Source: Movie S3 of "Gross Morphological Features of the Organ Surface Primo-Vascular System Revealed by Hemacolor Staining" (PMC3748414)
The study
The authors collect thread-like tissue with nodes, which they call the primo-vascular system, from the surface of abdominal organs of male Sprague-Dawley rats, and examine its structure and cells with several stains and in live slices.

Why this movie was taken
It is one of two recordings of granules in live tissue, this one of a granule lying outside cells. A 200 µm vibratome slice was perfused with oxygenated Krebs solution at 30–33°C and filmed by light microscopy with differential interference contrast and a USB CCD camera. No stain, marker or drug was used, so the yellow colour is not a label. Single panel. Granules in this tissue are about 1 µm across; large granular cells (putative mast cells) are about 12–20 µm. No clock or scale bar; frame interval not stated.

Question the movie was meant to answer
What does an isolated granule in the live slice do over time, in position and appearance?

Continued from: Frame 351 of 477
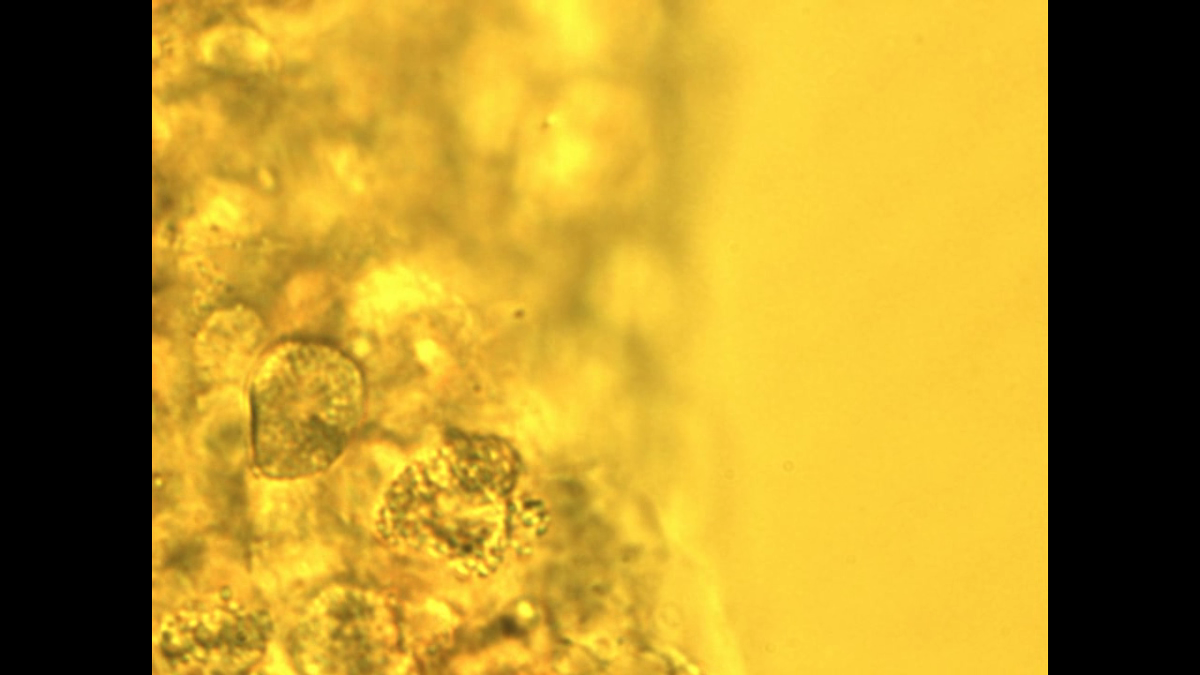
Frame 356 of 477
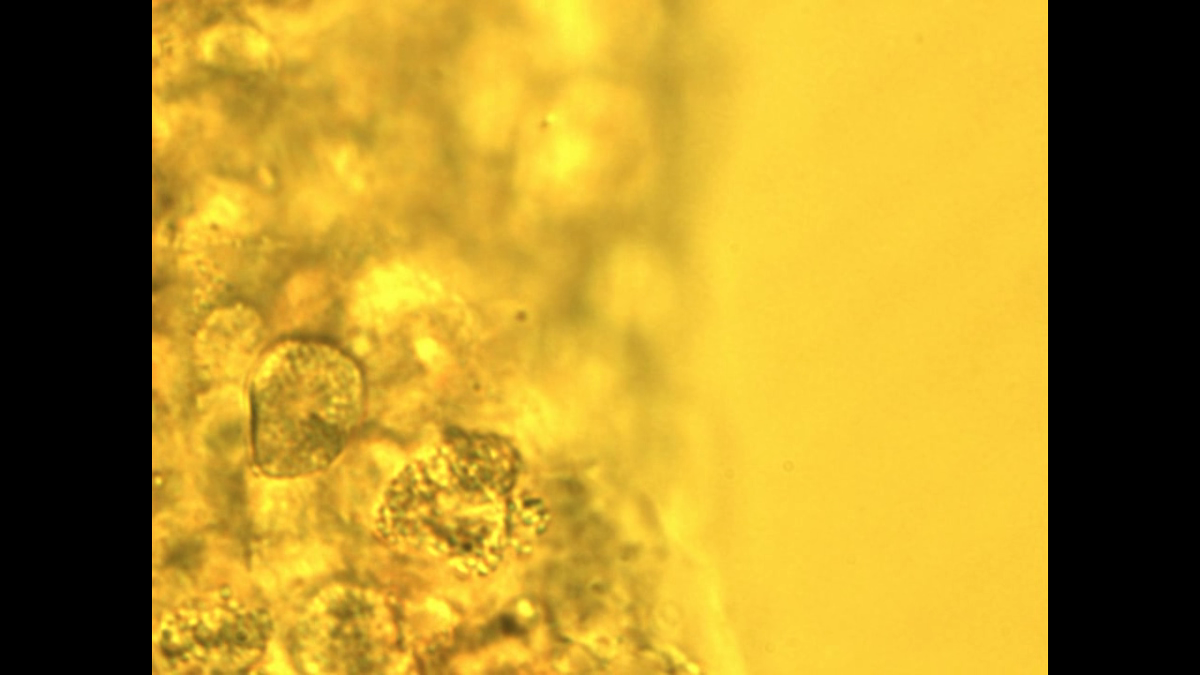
The free particle inches back toward the ragged granular cell and slightly toward the slice's edge, continuing the reversal seen in the last interval. It moves only about 3–4% of the intact cell's width, perhaps half a micrometre, near the limit of what can be resolved, with most of the step coming late. The lagging speck and both granular cells stay essentially in place, so the slice did not carry it. A second small move toward the ragged cell makes a steady drift away from it still less likely, but the step is too short to separate Brownian motion from fluctuating local flow.

The particle becomes slightly paler and softer, probably because it shifted in depth, as in its earlier reversible fades. The intact cell keeps its continuous boundary, and the ragged cell keeps its protruding cluster, so neither visibly releases granules.

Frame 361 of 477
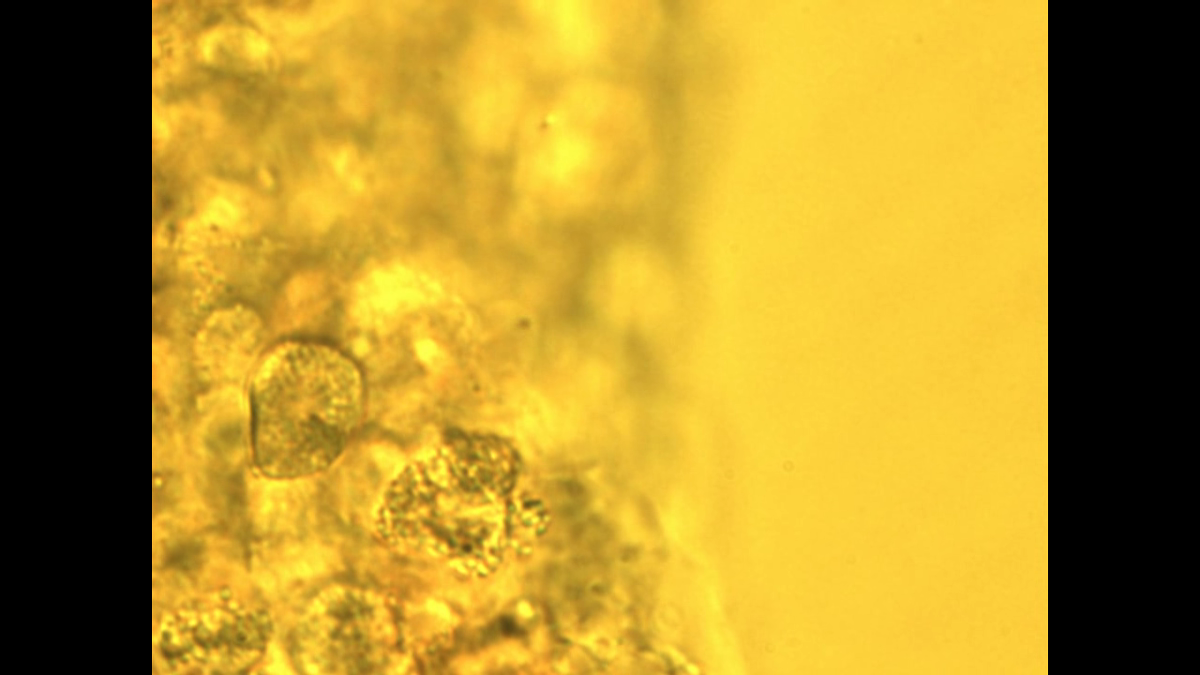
The free particle takes another step back toward the ragged granular cell, its third in a row, and also slips slightly toward the slice's edge. It barely moves at first, then makes most of the shift late, ending about 7% of the intact cell's width from its start, or roughly 1 µm. The lagging speck and both granular cells stay in place, so this is the particle's own motion.

Three moves in one direction could hint at a weak return flow, but such runs are also common in a random walk. The pause followed by a late step, after earlier travel the opposite way, still makes Brownian motion in a fluid-filled gap the simpler reading.

The particle looks paler and less compact by the end, probably from moving in depth again; dissolution would need a fade that does not reverse. The intact cell keeps its smooth boundary and the ragged cell its protruding cluster, with no visible release.

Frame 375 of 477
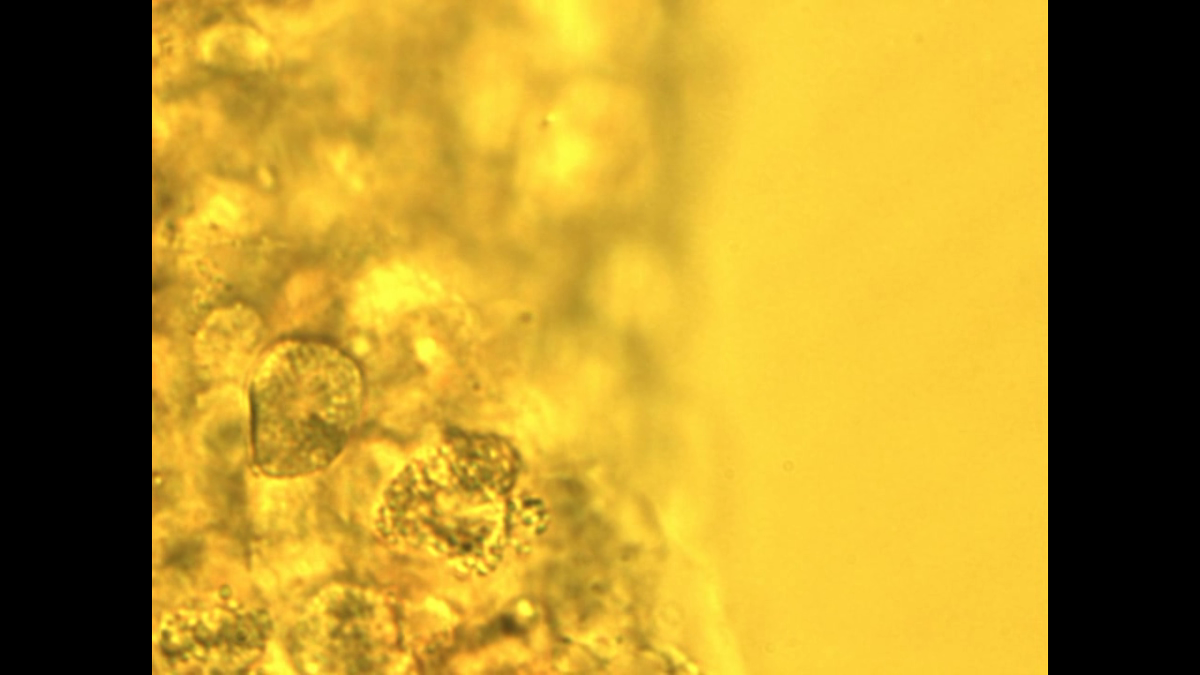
The free particle reverses again, which weakens the hint of a return flow toward the ragged cell raised by its last three steps. It makes one quick step away from that cell at the start, about a tenth of the intact cell's width (roughly 1–2 µm). It then lingers and slips partly back, ending only about 4–5% of a cell width from its start once a slight shared shift of the slice is subtracted. A fast step followed by partial backtracking suits Brownian motion in fluid, although fluctuating local flow could do the same.

The particle also darkens and sharpens after its early step, then pales again by the end. The fade in the previous interval therefore reversed, as expected for movement through the focal plane and not for a matrix that is dissolving. The intact cell keeps its continuous boundary and the ragged cell its protruding cluster, so neither shows visible release.

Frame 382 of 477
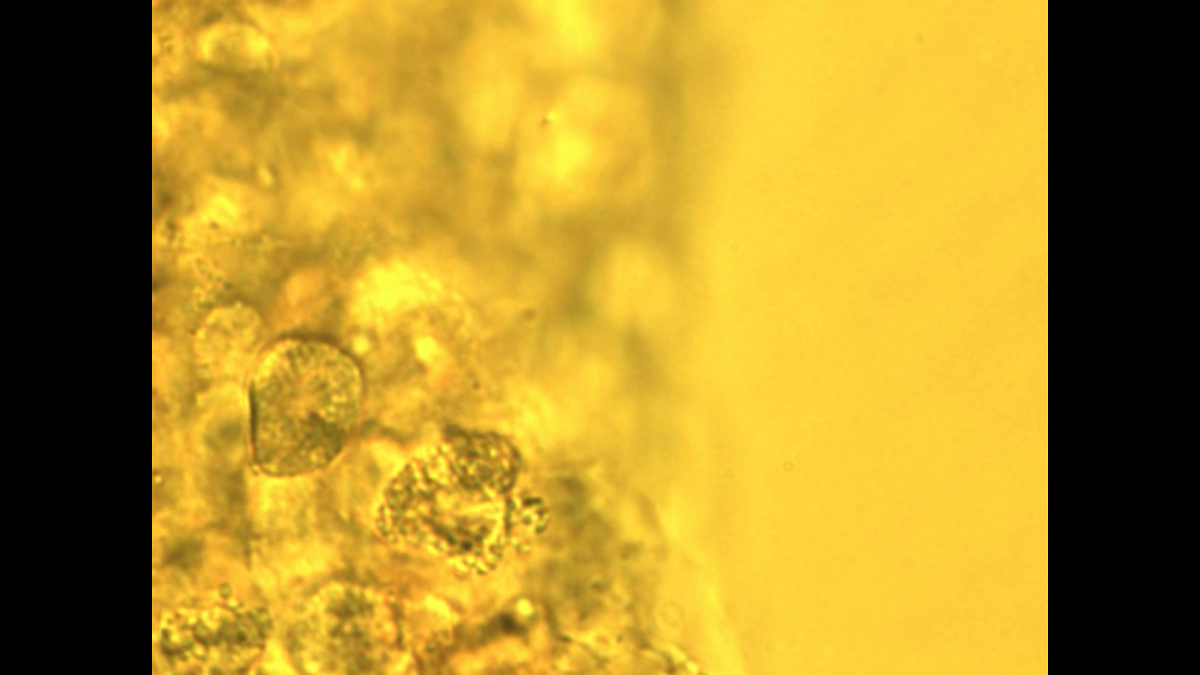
The free particle barely moves in this short interval, so its path still shows no sustained direction. It shifts slightly toward the slice's edge and away from the ragged granular cell, but part of the latter movement is shared with the cells. What remains is about 3% of the intact cell's width, perhaps half a micrometre, close to the resolution limit. Thermal jitter is enough to explain so small a step, which says nothing new about weak local flow.

The particle stays as pale as at the end of the last interval and looks only slightly broader, while the granular cells keep similar contrast, so it has probably remained a little out of the focal plane on its own. Its earlier fades reversed, and this one is too brief to suggest dissolution. The intact cell keeps its continuous boundary, and the ragged cell retains both its coarse granules and its protruding cluster, so there is no sign of new release supplying particles to the gap.

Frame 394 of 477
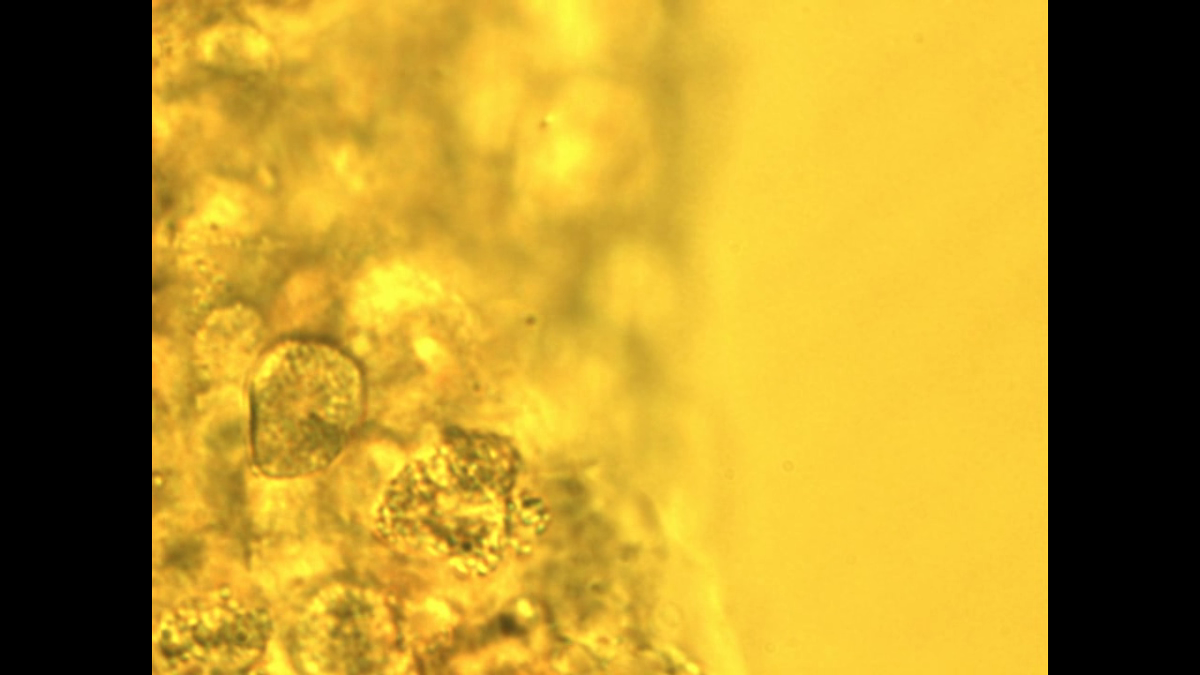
The free particle returns toward the focal plane, so the fade that lasted through the previous interval was again reversible, as expected for a durable body moving in depth and not for a dissolving matrix. It becomes darker and more compact over the second half of the interval, beginning before the cells change appearance, so at least part of this recovery is probably its own motion. After subtracting a slight late shift shared with the cells, it has moved about 5% of the intact cell's width, roughly 0.6–1 µm, mostly back toward the ragged cell. Brownian motion is enough for that, and no sustained drift emerges.

At the very end, both granular cells shift together by a very small amount, with slight changes of contrast across the field. Because everything changes at once, a small nudge of the slice or focus is more likely than swelling or degranulation. The intact cell's boundary stays continuous, the ragged cell keeps its protruding cluster, and neither visibly releases granules.

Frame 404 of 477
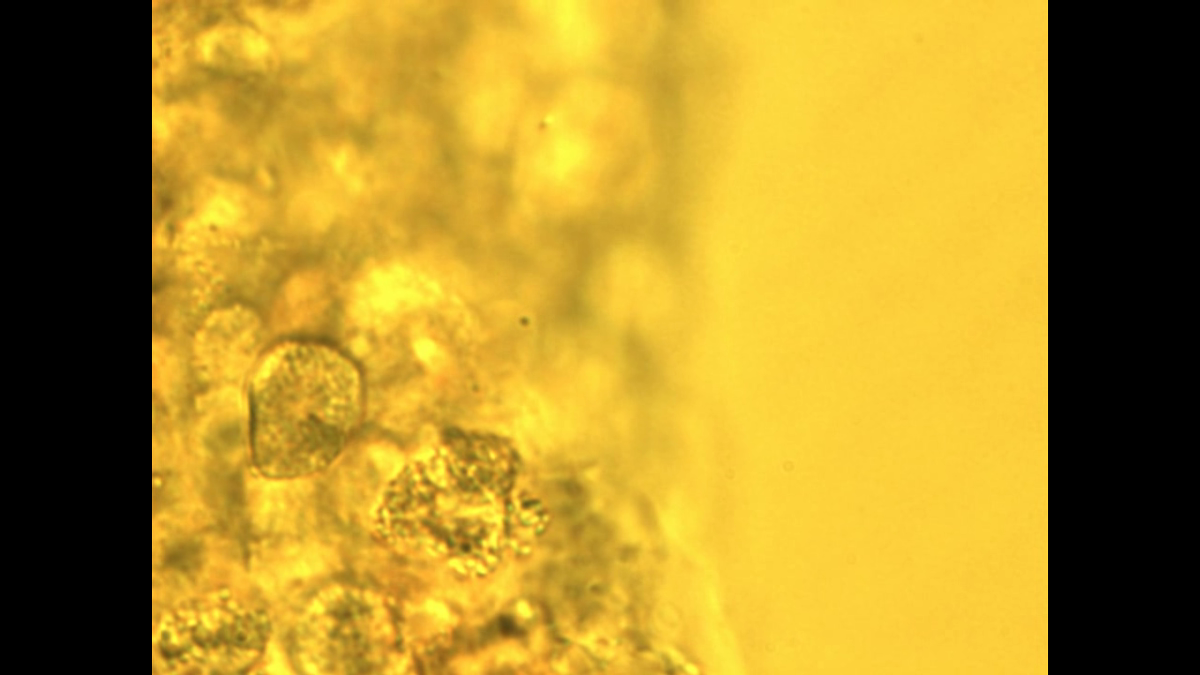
The free particle turns inward, away from the slice's free edge, while keeping about the same distance from the ragged granular cell. It holds almost still for the first half of the interval, then makes nearly all of its move late, ending about 5% of the intact cell's width from its start, or roughly 0.6–1 µm. The granular cells and the lagging speck stay in place, so this step is the particle's own. A pause followed by a step inward, across the direction of its last move, is what thermal motion would produce. It also gives no support to outflow toward the bath, though fluctuating local flow remains possible.

The particle ends slightly darker, rounder and better defined while the cells keep their contrast, so it has probably moved further into focus by itself, again without sign of dissolving. The intact cell's boundary stays continuous and the ragged cell keeps its protruding cluster, with no visible release.

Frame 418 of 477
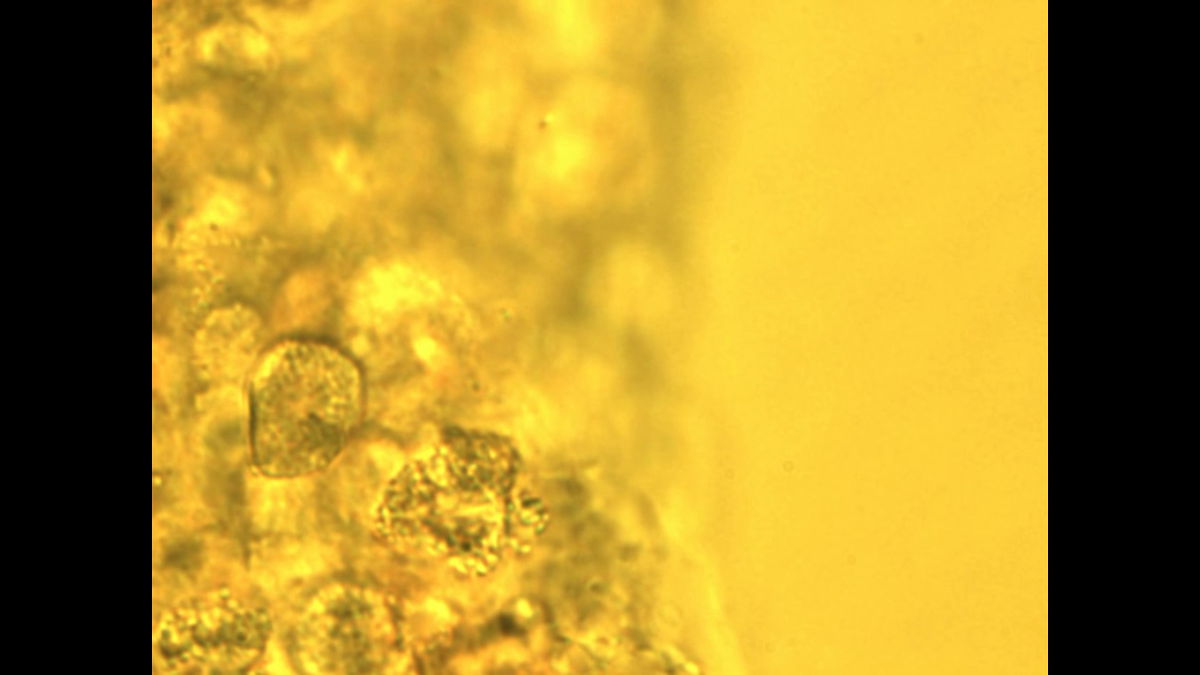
The free particle keeps moving inward, away from the slice's free edge, and leaves the focal plane, so its appearance changes more than its position. It creeps inward and slightly farther from the ragged granular cell while still dark, then loses its dark centre around the middle of the interval. By the end, a pale, refractile spot further inward is probably the same body. If so, it has moved nearly a fifth of the intact cell's width, roughly 2–4 µm, mostly after the fade began.

The granular cells keep their positions and contrast, so neither slice movement nor refocusing explains this. A small refractile body typically turns from dark to bright as it passes through focus, so thermal motion in depth is the likeliest cause. Rapid swelling or dissolution of the matrix could also weaken its contrast; a dark, compact return would argue against that. The continued inward motion gives no support to outflow. Neither granular cell visibly releases anything.

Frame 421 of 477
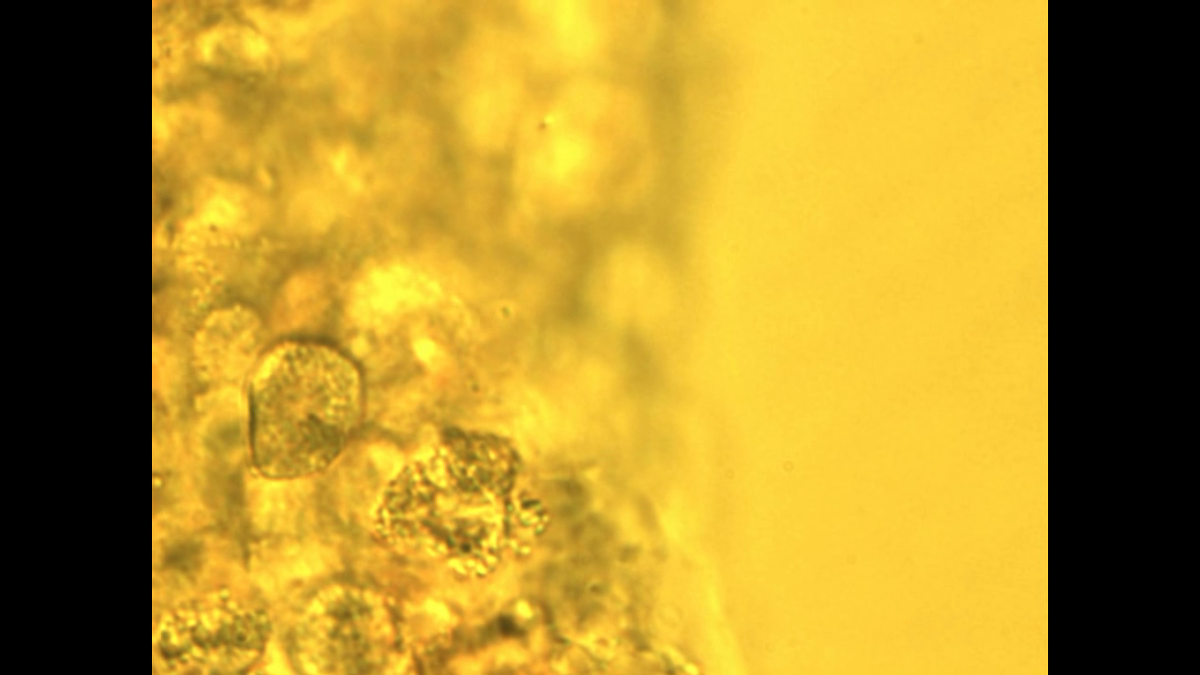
The free particle swings partly back toward focus in a single step between two successive images. The pale spot further inward becomes a small dark body with a brighter centre in almost the same place. This supports its identity as the same particle and makes dissolution or swelling of a granule matrix unlikely, since neither should reverse so fast. The return is only partial, however, so a fully dark, compact body would still be the stronger test. The cells and the second speck shift together very slightly but keep their patterns and contrast, so the particle probably moved in depth on its own rather than being refocused with the slice.

Its sideways shift is only about 2% of the intact cell's width, perhaps a third of a micrometre, so the inward run has paused. Brownian motion is enough to explain this, and so short a step cannot exclude weak local flow. Neither neighbouring granular cell visibly releases anything.

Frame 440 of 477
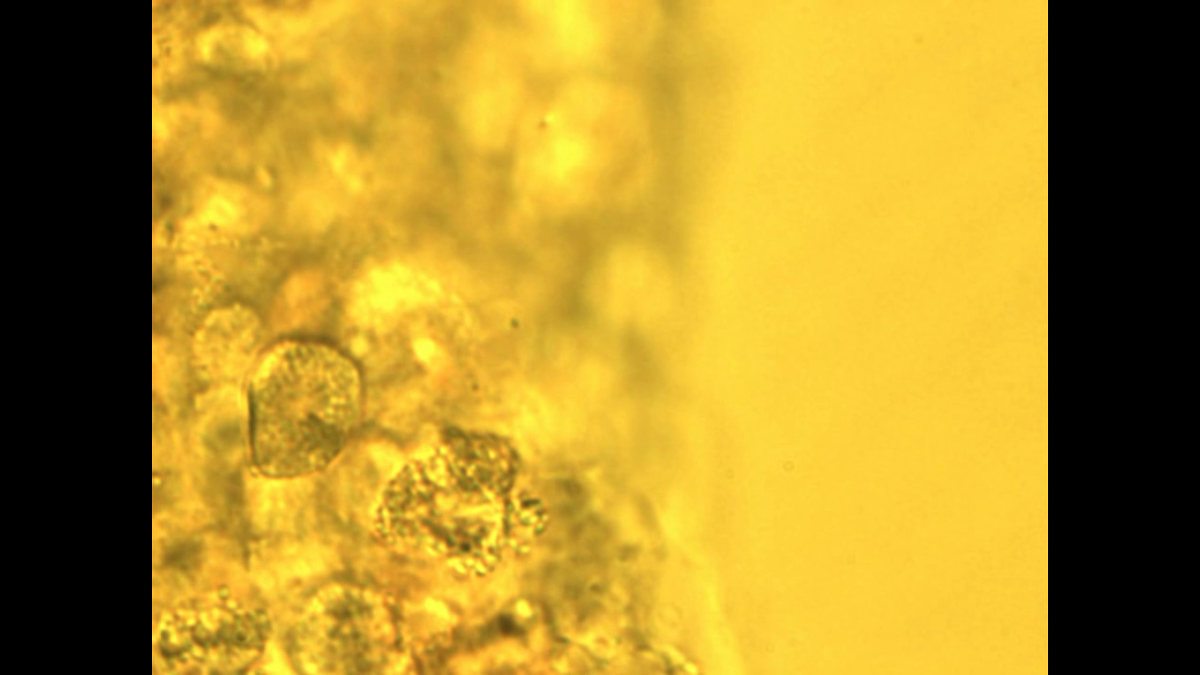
The free particle fades once more, then drops fully back into focus and reverses its inward run, so its path still has no lasting direction. It stays fairly dark at first, becomes a washed-out body with a bright centre around the middle of the interval as it edges away from the ragged cell, then darkens as it moves toward both the slice's free edge and the ragged cell. It ends about an eighth of the intact cell's width from its start, roughly 1.5–2.5 µm, dark and compact.

Because sideways movement and the contrast change come together while the cells hold position, the particle probably moved obliquely through the fluid by thermal motion, changing its depth as well. A brief swirl of local flow could do the same. Two losses of contrast in quick succession, each reversed, argue further against dissolution.

The intact cell's boundary stays continuous. The ragged cell keeps its protruding cluster, and neither visibly releases granules.

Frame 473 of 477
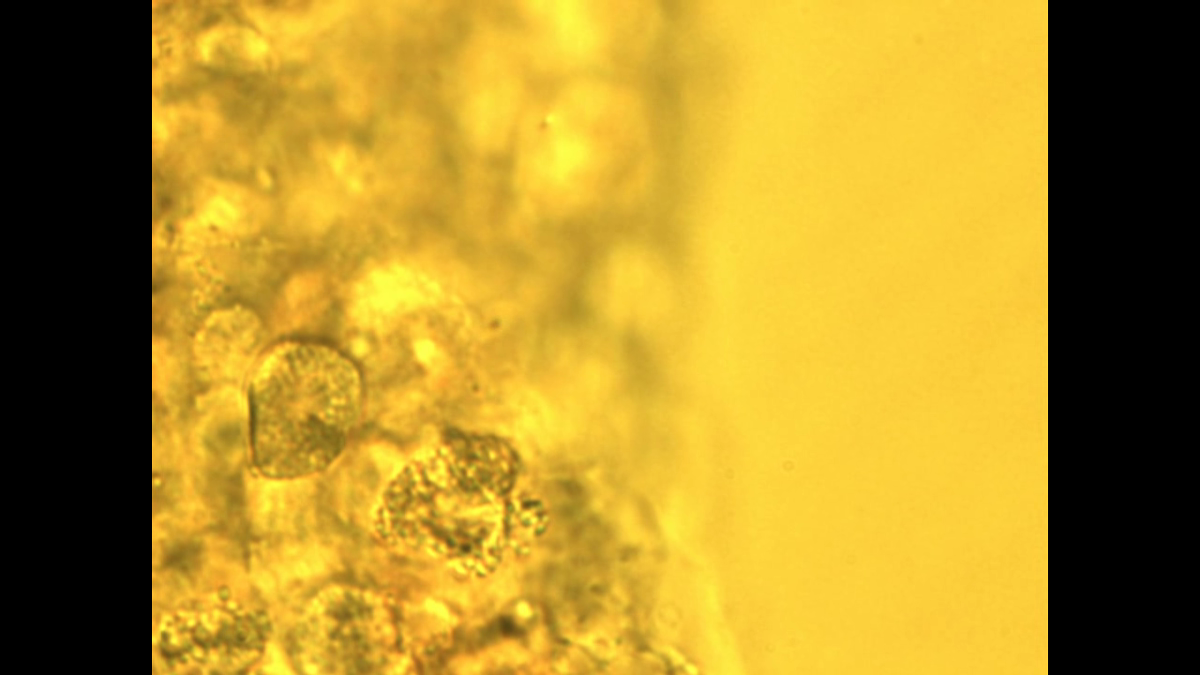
The free particle turns inward again, away from the slice's free edge, undoing its last outward step and showing once more that its path has no fixed direction. It moves inward by about a tenth of the intact cell's width, comes back outward by more than half of that, then makes a longer inward run. It ends about a sixth of a cell width from its start, roughly 2–3.5 µm, at nearly the same distance from the ragged granular cell. The second speck and both cells hold still, so this motion is the particle's own. A clear reversal inside the interval fits Brownian motion better than steady flow.

The particle fades briefly at its turning point, with a bright centre, then returns very dark before softening slightly at the end, which again suggests movement through focus and not dissolution. It now lies a little over half a cell width from the speck it once nearly touched, mostly farther from the ragged cell, so a weak drift along the gap is not excluded. Neither neighbouring granular cell visibly releases anything, so its origin remains unproven.

